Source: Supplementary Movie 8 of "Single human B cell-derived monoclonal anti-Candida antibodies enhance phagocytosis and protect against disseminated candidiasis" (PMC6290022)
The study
The authors clone antibody genes from single B cells of people who had recovered from Candida infection, make recombinant human IgG1 antibodies, and test their binding to fungal cells and what they do in macrophage assays and in mice.

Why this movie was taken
It is the antibody half of a pair using Candida auris, a multidrug-resistant yeast; the other movie uses a control IgG1. Live wild-type C. auris (green; the methods describe FITC staining of the cell for C. albicans) was pre-incubated with AB119, an antibody raised against whole C. albicans cells, then added to J774.1 mouse macrophages. Magenta is LysoTracker Red, a dye for acidic compartments, in the macrophages; grey is transmitted light. In its C. albicans assays the paper takes loss of FITC fluorescence as the sign of complete engulfment. Single panel, spinning disk confocal, about 1 min per frame, first 60 min; small clock at top right. Scale bar 17 µm.

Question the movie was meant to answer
How do macrophages and AB119-treated C. auris cells interact over the first hour, and what happens to the fungal cells?

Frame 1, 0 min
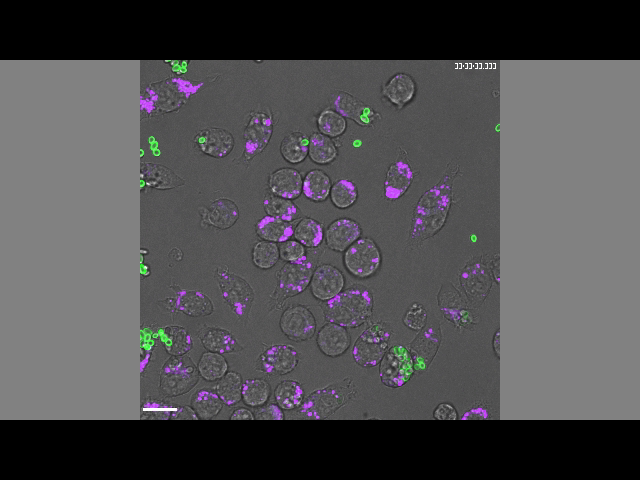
The system pairs J774.1 macrophages with live *Candida auris*, a yeast that, unlike *C. albicans*, usually stays as small oval budding cells rather than making hyphae. FITC appears to mark the yeast wall, giving each fungal cell a bright rim. Any AB119 bound to that wall is unlabelled; its Fc tails should be free to engage Fcγ receptors on macrophages. In other work, clustering of these receptors drives actin-rich membrane around the target. The phagosome then seals, acidifies and fuses with lysosomes. LysoTracker reports those acidic compartments, while FITC should dim after engulfment, partly because acid quenches fluorescein; dimming alone therefore would not prove killing.

The encounter is at an early, uneven stage. Most macrophages carry no yeast and keep their acidic vesicles as scattered puncta or clusters at one side. Several yeasts lie free, singly or in small groups that could be budding clusters or antibody-linked clumps. Others already touch macrophages, including one wedged between two neighbours. One macrophage low in the field holds many yeasts within its outline, some with fainter rims, so uptake probably began before recording. Yeast within an outline could still lie on the cell surface. The next hour tests capture, engulfment and acidification; without the control movie, AB119's contribution cannot be isolated.

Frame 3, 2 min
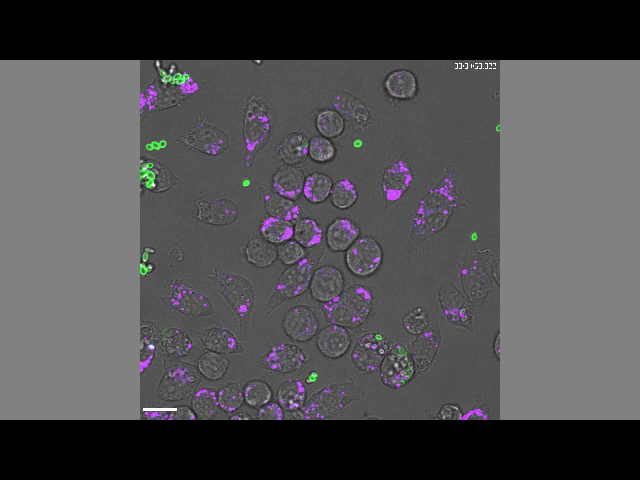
Macrophages are now engulfing yeast within one or two minutes of contact, and some of the dimmed yeasts can still be seen inside. The bright yeasts that sat between the heavily loaded cell and its neighbour lose FITC by 2 min, and three or so oval outlines now lie in that neighbour's near end. At the lower left a clump of a dozen yeasts goes the same way, leaving pale bodies inside two macrophages. Single yeasts on another macrophage and on the one at the top also dim and vanish, and the wedged yeast fades stepwise. Free yeasts stay bright, which argues against general bleaching.

Bodies that persist without FITC fit sealing and acid quenching of fluorescein, probably after Fcγ-receptor uptake, better than yeasts drifting out of focus, although focus could still explain individual cases.

The lower macrophage at the left edge shows the earliest link to acid: from 1 min one yeast-sized body, where the clump meets its rim of acidic vesicles, carries FITC and LysoTracker together. An overlying vesicle could mimic this, and most newly dimmed yeasts have no LysoTracker ring.

Supply continues, and another left-edge macrophage now holds a cluster on or within its outline.

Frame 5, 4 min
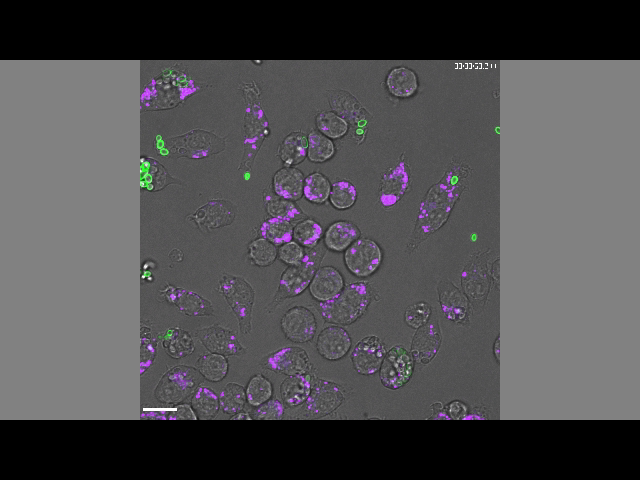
Capture and engulfment are proceeding together, with FITC loss coming abruptly after contact. The macrophage at the upper left keeps a bright yeast cluster at its margin through 3 min; a minute later the rims are faint and within its outline. Near the bottom, a free yeast pair meets neighbouring macrophages at 3 min and is only a faint rim in one of them by 4 min. The bright yeast on the heavily loaded cell's neighbour also disappears. A still-free yeast stays bright, so phagosome sealing and early acidification are likely, though focus shifts could contribute.

Other macrophages are just making contact: the elongated cell at the right now carries a bright, newly arrived yeast, another extends to a yeast chain, and a ruffled margin holds two more. Active reaching and medium drift probably both contribute.

The wedged yeast's rim is still visible, so its earlier stepwise fading did not establish completed engulfment. LysoTracker has not formed clear rings around newly dimmed yeasts.

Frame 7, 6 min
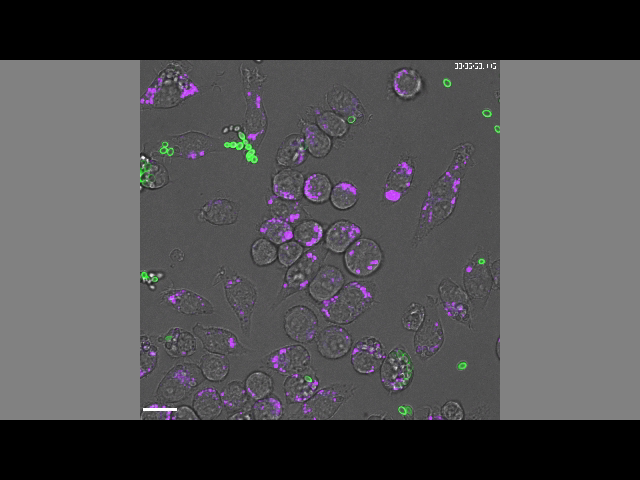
Macrophages continue to take up yeast, and multi-yeast groups go in more slowly than singles. The elongated cell at the right holds a bright yeast at 4 min, shows only a faint rim at 5 and none at 6, and one of the two yeasts at the ruffled margin also disappears. In the upper-left macrophage the last faint rims vanish, yet rounded bodies remain in transmitted light, so the yeasts are probably inside with their fluorescein quenched. In the lower left-edge macrophage, the body that carried FITC and LysoTracker together has lost most of its FITC by 6 min and keeps LysoTracker, as expected if acid is quenching the dye.

Not every dimming is uptake. The yeast on the lower macrophage, faint at 4 min, is bright again from 5, so focus caused that drop, and the left-edge cluster's uneven dimming could be focus or staggered sealing. A trio against its neighbour's margin stays bright.

A branched clump of a dozen or so yeasts reaches the tip of an elongated macrophage by 6 min. Budding could not build it that fast, so it probably drifted or settled in. Incomplete daughter separation or surface adhesion, both known in some C. auris isolates (PMC10035925), or cross-linking by bivalent AB119 could hold it together.

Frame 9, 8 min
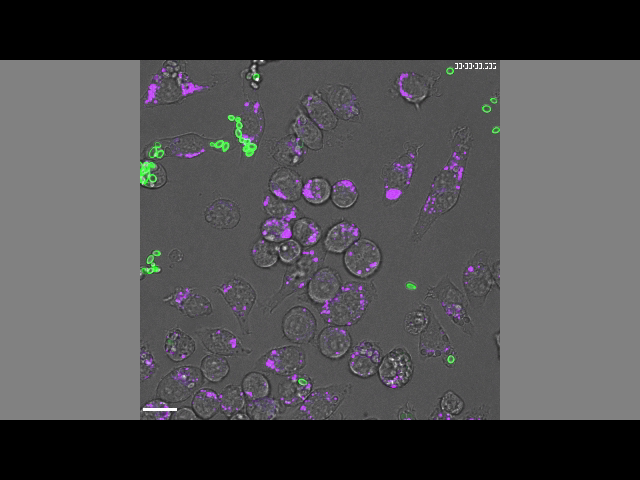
Two macrophages are now dividing the branched yeast clump, and a second clump is arriving. Four or so yeasts that were a side branch at 7 min sit apart at 8 min, against the near tip of the left-hand macrophage, while a chain of the rest stays pressed along the elongated cell. Pulling by membrane protrusions would explain the split, though weak links breaking in moving medium could too. At the elongated cell's opposite, ruffled end a separate group of at least six refractile yeasts, only one with FITC in focus, comes down onto the membrane by 8 min.

The heavily loaded macrophage loses most of its FITC rims over two minutes, yet its rounded cargo stays plainly visible. That fits completed enclosure with quenching. In the neighbour beside it, LysoTracker vesicles have moved up against the row of FITC-negative outlines without ringing them. Single yeasts on the ruffled margin and on a right-hand macrophage also vanish, and a free yeast reaches another cell's edge.

Focal position strongly affects FITC: the trio on the left-hand macrophage fades at 7 min and is bright again at 8, the left-edge cluster brightens, and free yeasts pass from FITC-negative to bright. A single FITC drop therefore does not time uptake.

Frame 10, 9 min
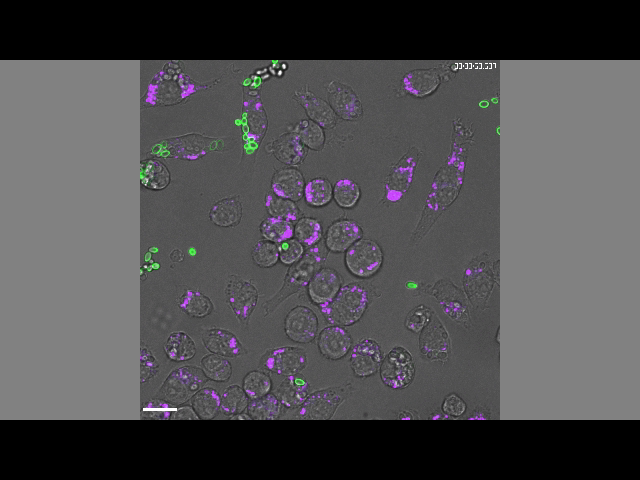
The left-hand macrophage appears to be engulfing its share of the divided clump. The side-branch yeasts were bright against its tip at 8 min. By 9 min two thin, faint rims lie within the tip, and the cell margin extends past them. The chain on the neighbouring elongated cell and the free yeasts at the left edge stay bright, so dimming follows position in a macrophage. Rapid Fcγ-receptor uptake with early quenching is probable, although focus may contribute and the remaining branch yeasts are unaccounted for.

The elongated macrophage now faces yeast at both ends. It has bound the first chain along its flank without visible FITC loss, so contact alone does not dim the yeasts. At its far end the second clump has docked: two or three yeasts touching the membrane are in focus and bright, while a string of refractile ones trails away above it.

The left-edge macrophage's cluster weakens while refractile bodies remain, which is less decisive given its earlier rebound. Elsewhere a FITC-negative refractile spot by a small round macrophage gives way to a bright yeast on it, consistent with settling into focus. The newly dimmed yeasts have no LysoTracker rings, so strong acidification and killing remain unshown.

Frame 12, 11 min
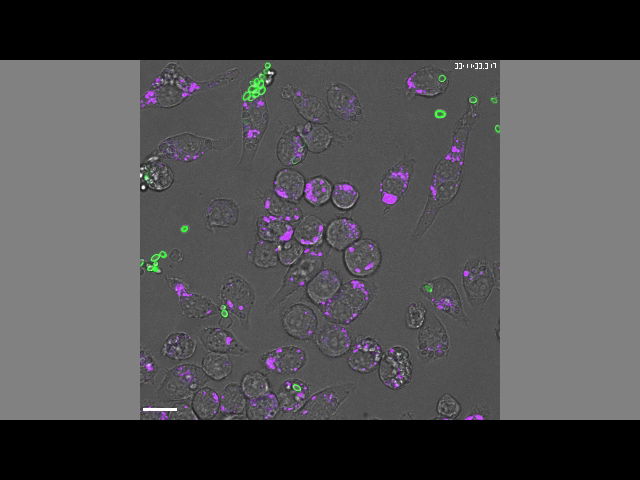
The elongated macrophage is engulfing the first clump while it gathers the second. Of the flank chain it had held since 8 min only one yeast stays bright at 10 min, and by 11 min a faint rim remains, while rounded bodies sit within the cell's flank and narrow end. The left-hand macrophage likewise loses its last FITC rims but keeps rounded bodies at both poles. Because these bodies are visible in transmitted light, sealed phagosomes with acid-quenched fluorescein are more likely than yeasts leaving.

At the other end of the elongated cell the second clump packs down: about six bright yeasts touch the membrane at 10 min and ten or so at 11, as the refractile ones become fewer. They arrived only about three minutes ago, so their brightness need not mean that bulk has stalled uptake.

One right-hand macrophage shows the fuller sequence: its margin reaches a bright yeast at 10 min, and a minute later the yeast is inside the outline and dimmer. The yeast on the small round macrophage loses FITC by 10 min and leaves a refractile body in its place. Thin LysoTracker rims now surround some of the pale outlines in the left-hand macrophage, whereas elsewhere vesicles only lie beside cargo; killing remains unshown.

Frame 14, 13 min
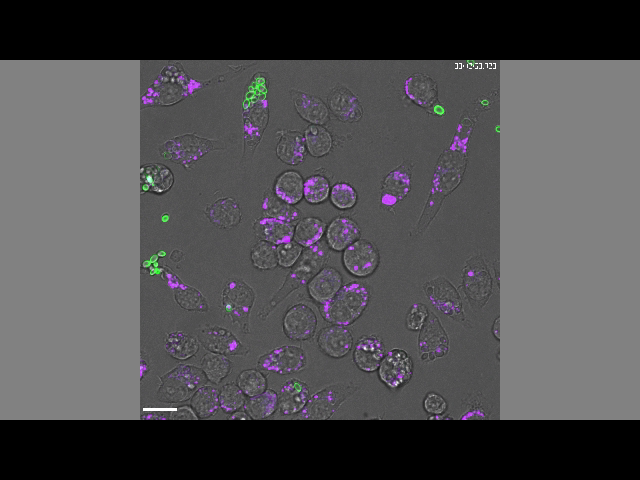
The elongated macrophage has begun enclosing the second clump as a group. Ten or more yeasts protruded from its tip through 12 min, but by 13 min its outline closes around them, about five minutes after they arrived. Their FITC rims stay bright, so membrane has probably advanced over the clump before phagosomes seal or acidify.

Smaller targets go faster. A yeast pair sits at the lower margin of a central-left macrophage at 11 min and over its flank, still bright, at 12; a minute later only one faint rim remains, overlapping LysoTracker signal. The right-hand macrophage that took a single yeast now holds a dark oval in its tip with no FITC, so that yeast stayed inside.

Acid is reaching some of the cargo. In the left-hand macrophage, thin LysoTracker rims 4–5 µm across surround several yeast outlines that lost FITC at 10–11 min, as expected for phagosomes that have begun fusing with acidic vesicles. A new yeast on the same cell is bright at 12 min and faint at 13.

Macrophages also reach for targets. One extends its pointed tip to the left-edge free cluster, and the top-right cell stretches its margin to a nearly stationary yeast. Active protrusion, perhaps receptor-guided on contact, therefore supplements drift.

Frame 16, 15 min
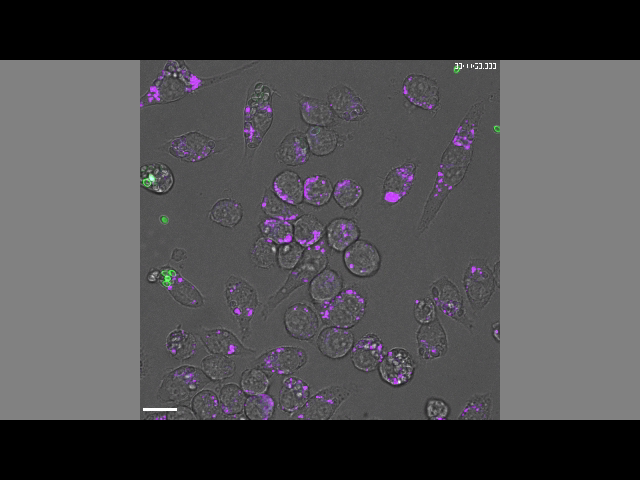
The elongated macrophage has probably sealed its phagosome, or several, around the clump. About ten yeasts that were bright inside its tip at 13 min lose nearly all FITC together by 14 min, and only traces remain at 15. Their oval outlines stay visible, so they have not left. Such synchrony suggests a shared compartment or nearly simultaneous closure, with acid then quenching the fluorescein. LysoTracker vesicles gather beside the cargo without ringing it, so lysosome fusion and killing remain unshown.

The macrophage that had reached the left-edge cluster is now drawing it in. By 15 min about five bright yeasts sit within its near end, while refractile ones without FITC remain outside, probably above or below focus.

The top-right macrophage's yeast loses FITC between 14 and 15 min, and another fades as the long right-hand macrophage's tip reaches it. Neither leaves a clear body, so uptake there is only probable. The left-edge macrophage still keeps bright cargo, so signal loss is not uniform.

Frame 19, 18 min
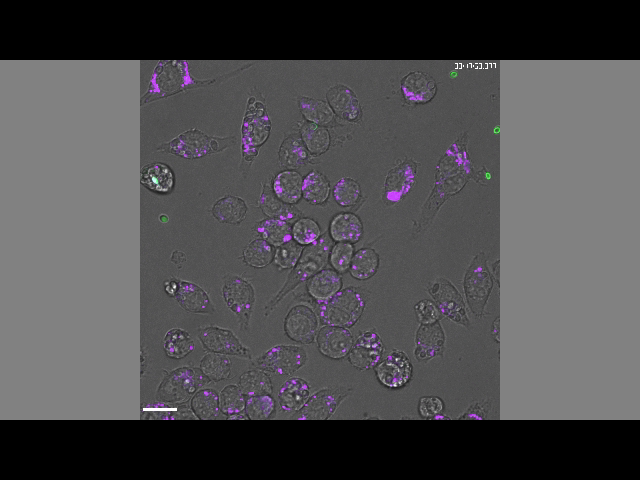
A macrophage divides in the central group while its neighbours keep taking up yeast. This large round cell, with no obvious cargo, elongates by 16 min and is two cells by 17, with LysoTracker vesicles beside the new boundary; at 18 min both daughters are rounded and hold acidic vesicles. J774.1 is a proliferating line, so ordinary mitosis is likelier than a response to yeast.

The macrophage at the left-hand cluster has probably engulfed its FITC-positive part: FITC shrinks at 16 min and is gone by 17. Refractile bodies persist at its tip, however, and some already lacked FITC while apparently outside at 15 min, so FITC loss alone cannot prove enclosure here.

The left-edge macrophage loses a marginal bright yeast but retains one intensely fluorescent, yeast-sized body. It is filled rather than rimmed and carries LysoTracker as well as FITC, so an unacidified compartment is a poor explanation; a heavily stained, perhaps permeable yeast in an acidic compartment fits better, though spillover from very bright FITC is possible.

In the long right-hand macrophage LysoTracker vesicles pack around a pale body, probably one of its earlier yeasts. The cell shortens, broadens and extends membrane toward a newly arrived yeast, which stays bright.

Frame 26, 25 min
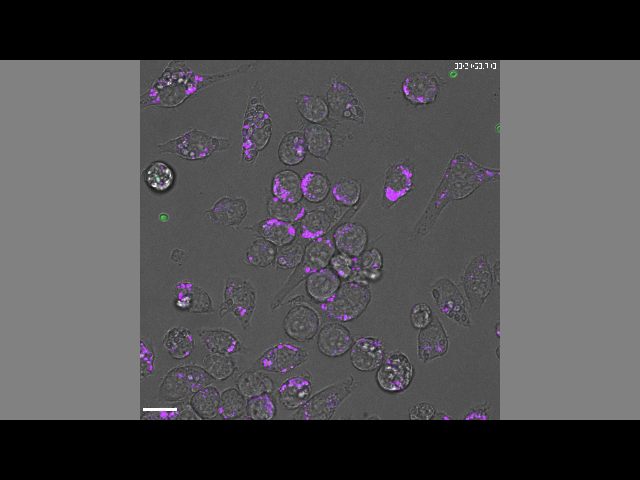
The two daughters of the 17 min division have become strongly unstable. The outer one starts blebbing by 20 min, its sister follows by 22, and by 25 both are clusters of refractile lobes. Because blebbing begins about three minutes after the cells separated, it probably reflects an unsettled cortex as they leave mitosis. Apoptosis would look similar at this stage, but neither daughter held obvious yeast, so fungal damage is not the evident cause.

Uptake is now limited by supply. The yeast that the long right-hand macrophage had reached for lies at its margin at 19 min, still has FITC at 20 and has none by 21, while the cell spreads on past that site. In the same cell a closed LysoTracker ring surrounds a pale, yeast-sized body at 19 min, good evidence of an acidified phagosome around earlier cargo. The few free yeasts keep their rims.

The left-edge macrophage's doubly labelled body loses FITC and shrinks to a small spot, while the cell rounds and becomes more refractile. At the left-hand cluster the macrophage's very bright refractile bodies shift from its edge to over its centre and back within minutes. They could be yeasts riding on its surface, so LysoTracker vesicles below them do not show that they are inside.

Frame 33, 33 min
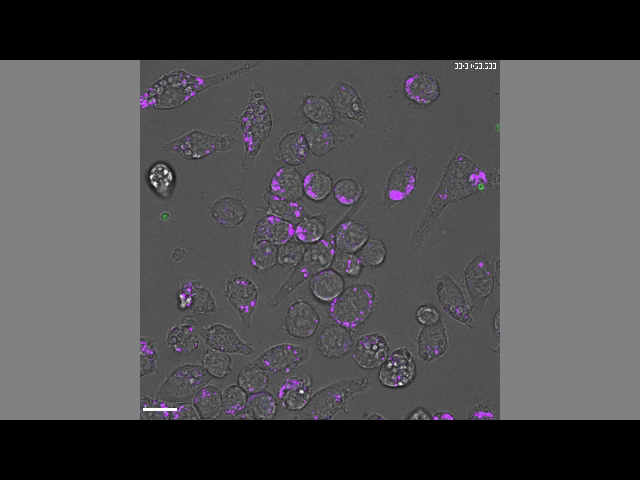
The two blebbing daughter cells are recovering rather than disintegrating. Their lobes keep changing through 28 min, then the outer cell draws them in and is a smooth round cell by 33, while its sister is still partly lobed. Reversal on this time scale argues against apoptosis and fits transient cortical blebbing after division.

Uptake continues wherever a yeast comes within reach. The top-right macrophage extends thin protrusions to the nearby free yeast by 26 min and its margin is on it at 27. At 28 the yeast is inside the stretched tip and dimmer, and FITC is only a trace by 29–30. Reach, contact, entry and dimming in that order make engulfment likely here.

In the long right-hand macrophage LysoTracker vesicles gather into a dense cluster against a pale, yeast-sized body, plausibly the yeast it took at 19–21 min. Another yeast settles beside the cell and lies within its outline by 33 min, still brightly FITC-positive, so it may be surface-bound or newly enclosed. The free yeast at the left stays FITC-positive throughout.

The left-edge macrophage has lost its last FITC spots and nearly all its LysoTracker and is round and very refractile. It may be stressed or dying, although rounding also lifts vesicles out of focus. In other loaded macrophages oval yeast outlines persist, giving no sign of fungal destruction.

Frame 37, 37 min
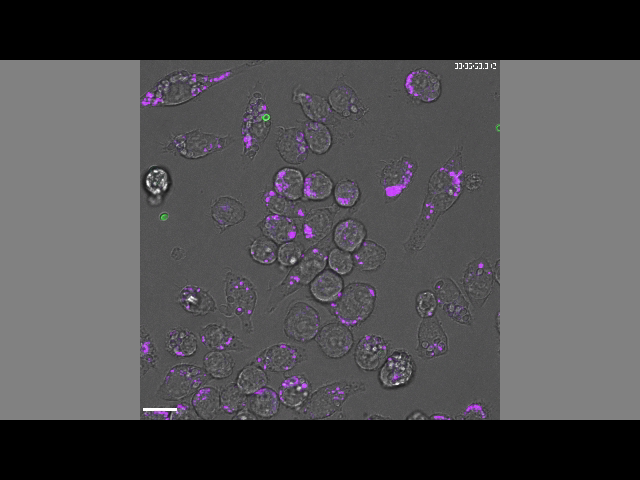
The long right-hand macrophage has probably just sealed the yeast that was still bright within its outline at 33 min: FITC is gone by 34, beside the same dense LysoTracker cluster. Refractile bodies sit among those vesicles, but one was already there before this yeast arrived, so they do not identify it, and no acidic ring confirms it. A heavily loaded upper macrophage gains a yeast at 35 min, and this one stays bright through 37. Prior feeding might slow closure, or the yeast may simply rest on its surface.

The macrophage at the top left moves LysoTracker vesicles out along its thin process from 36 min, probably on microtubules, so the acidic pool is mobile rather than committed to cargo.

Both blebbing daughter cells have now recovered: the lagging sister is smooth by 35 min and the outer one flattens, further supporting reversible blebbing after division. The left-edge macrophage instead stays refractile without visible LysoTracker and shows a small protrusion by 37, consistent with dying though not proof of it. Oval yeast outlines persist among acidic vesicles in other cells, with no visible breakdown.

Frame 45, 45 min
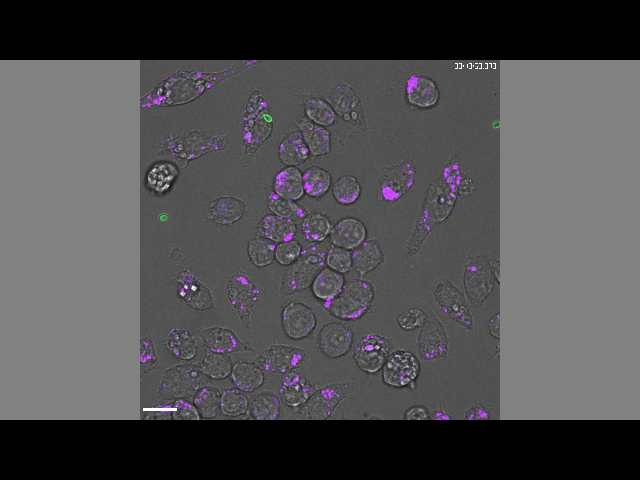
Lysosomal delivery gains strong support in a single cell. In the loaded macrophage beside the heavily loaded, refractile one, a compact LysoTracker-filled oval, about 5 by 3 µm and so the size of a yeast, appears at 44 min where a pale cargo body lay at 43, and persists at 45. A phagosome that has acidified, probably by fusing with lysosomes, would explain it. A yeast becoming permeable to the dye or an enlarged lysosome is also possible, and neither killing nor digestion is shown. Its neighbours in the same cell stay mostly unlabelled, so cargo is maturing unevenly.

The upper macrophage's late yeast is FITC-positive for most of this interval and now looks more oval. It vanishes at 39 min and is back by 41, but LysoTracker signal drops across the whole field in that same frame, so this is a focal shift and not sealing. The yeast is therefore probably surface-bound or in an unacidified compartment. The free yeast also keeps its FITC.

In the central group, one spread macrophage rounds up by 42 min, possibly entering mitosis, and another retracts its trailing process. The left-edge macrophage stays lobed and refractile with at most one LysoTracker spot, still consistent with stress or dying.

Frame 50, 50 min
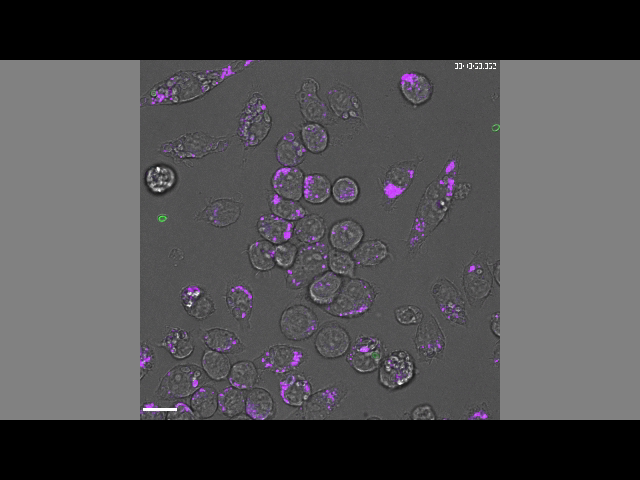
A lower-left macrophage now shows a yeast passing from FITC-positive to acidic. One yeast is bright on it at 47 min. At 48 an oval body in its place has no FITC and LysoTracker inside it, and by 49 a LysoTracker-filled oval of yeast size, about 4.5 by 3 µm, fills the site and persists at 50. That order fits sealing, quenching and delivery to an acidic compartment within about two minutes, with dye perhaps entering the yeast itself. Fungal death is not shown.

Acidic compartments also persist elsewhere. The LysoTracker-filled oval in the loaded macrophage remains, while a dim new yeast sits at that cell's margin. In the macrophage at the left-hand cluster a thick LysoTracker ring forms at about 46 min and lasts to 50, probably a mature phagosome or a swollen vacuole. A macrophage atop the central group shows a thinner ring by 50, without an obvious yeast inside.

Capture continues at low supply. The top-left macrophage meets yeasts at both ends by 49 min, and by 50 one is a faint rim inside its outline and the other is gone from its process. The upper macrophage's long-bright yeast disappears at 47, returns dimly at 48–49 and is only a trace at 50, while an oval body stays at that margin. Free yeasts keep their FITC.

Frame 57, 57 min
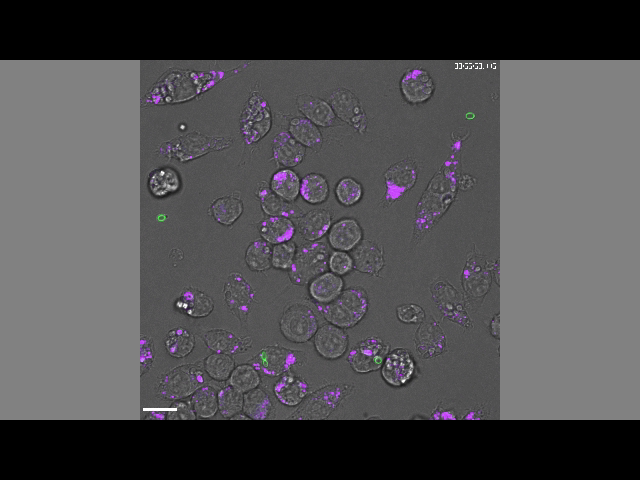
Another yeast turns from FITC-positive to LysoTracker-filled, while other late yeasts stay outside or unsealed. A loaded lower-left macrophage holds a bright yeast at 54–55 min; LysoTracker appears at that spot at 56, and by 57 a compact LysoTracker-filled body has replaced the FITC. As with the 47–49 min case, sealing and strong acidification within about two minutes is the best reading.

The upper macrophage's long-bright yeast flickers at 51–52 min and has no FITC from 53, yet its oval body stays at the cell margin. It did not leave, so late enclosure with quenching is likely. By contrast a yeast pair, perhaps mother and bud, lands on a lower macrophage at 52 min, drops from view at 53 and is bright from 54 to 57, and the loaded macrophage's marginal yeast brightens. Both probably sit on the surface or in unsealed cups. The top-left macrophage's yeast is bright at 51 and gone at 52.

The LysoTracker-filled ovals and the thick ring at the left-hand cluster persist, consistent with stable acidification. The ring atop the central group fades to a thin oval outline around an apparently empty interior. The long right-hand macrophage extends a process carrying LysoTracker vesicles. Free yeasts keep their FITC, and fungal death is still not shown.

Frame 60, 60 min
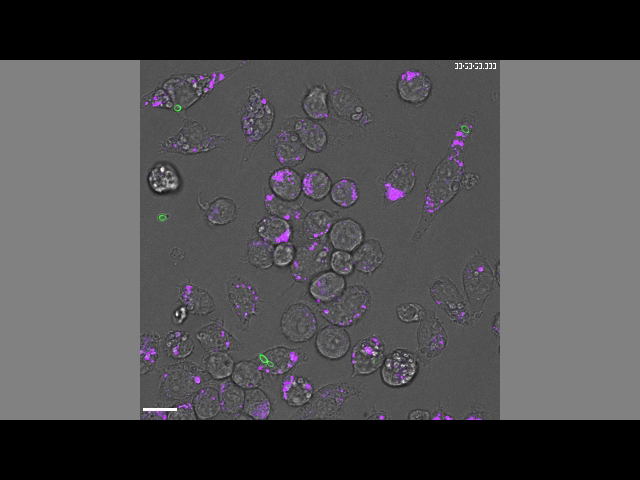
The long right-hand macrophage catches a yeast that had stayed free beside it. Its process spreads a ruffled tip toward the yeast from 56 min and reaches it by 59, and by 60 the yeast has moved back along the process toward the cell body, next to LysoTracker vesicles. That reach-then-pull order fits actin-driven protrusion, receptor binding and retraction, perhaps through Fcγ receptors. The FITC rim is still bright, so the phagosome is probably unsealed or not yet acidic.

The top-left macrophage gains a yeast at its margin, which settled into focus nearby at 58 min. The loaded macrophage's marginal yeast dims from 58 min but keeps a faint rim at 60, so enclosure there is only probable. The pair on the lower macrophage remains bright and now lies across its edge, as expected of a surface-bound target.

The LysoTracker-filled ovals in the loaded and lower-left macrophages persist to the end. The ring atop the central group is clear at 58 and 59 min, still with no yeast evident inside, so it may be a macropinosome as readily as a maturing phagosome.

At one hour, capture and engulfment are well supported, and acidification is convincing around a few yeasts but patchy overall. Yeast killing and AB119's own contribution remain unshown.

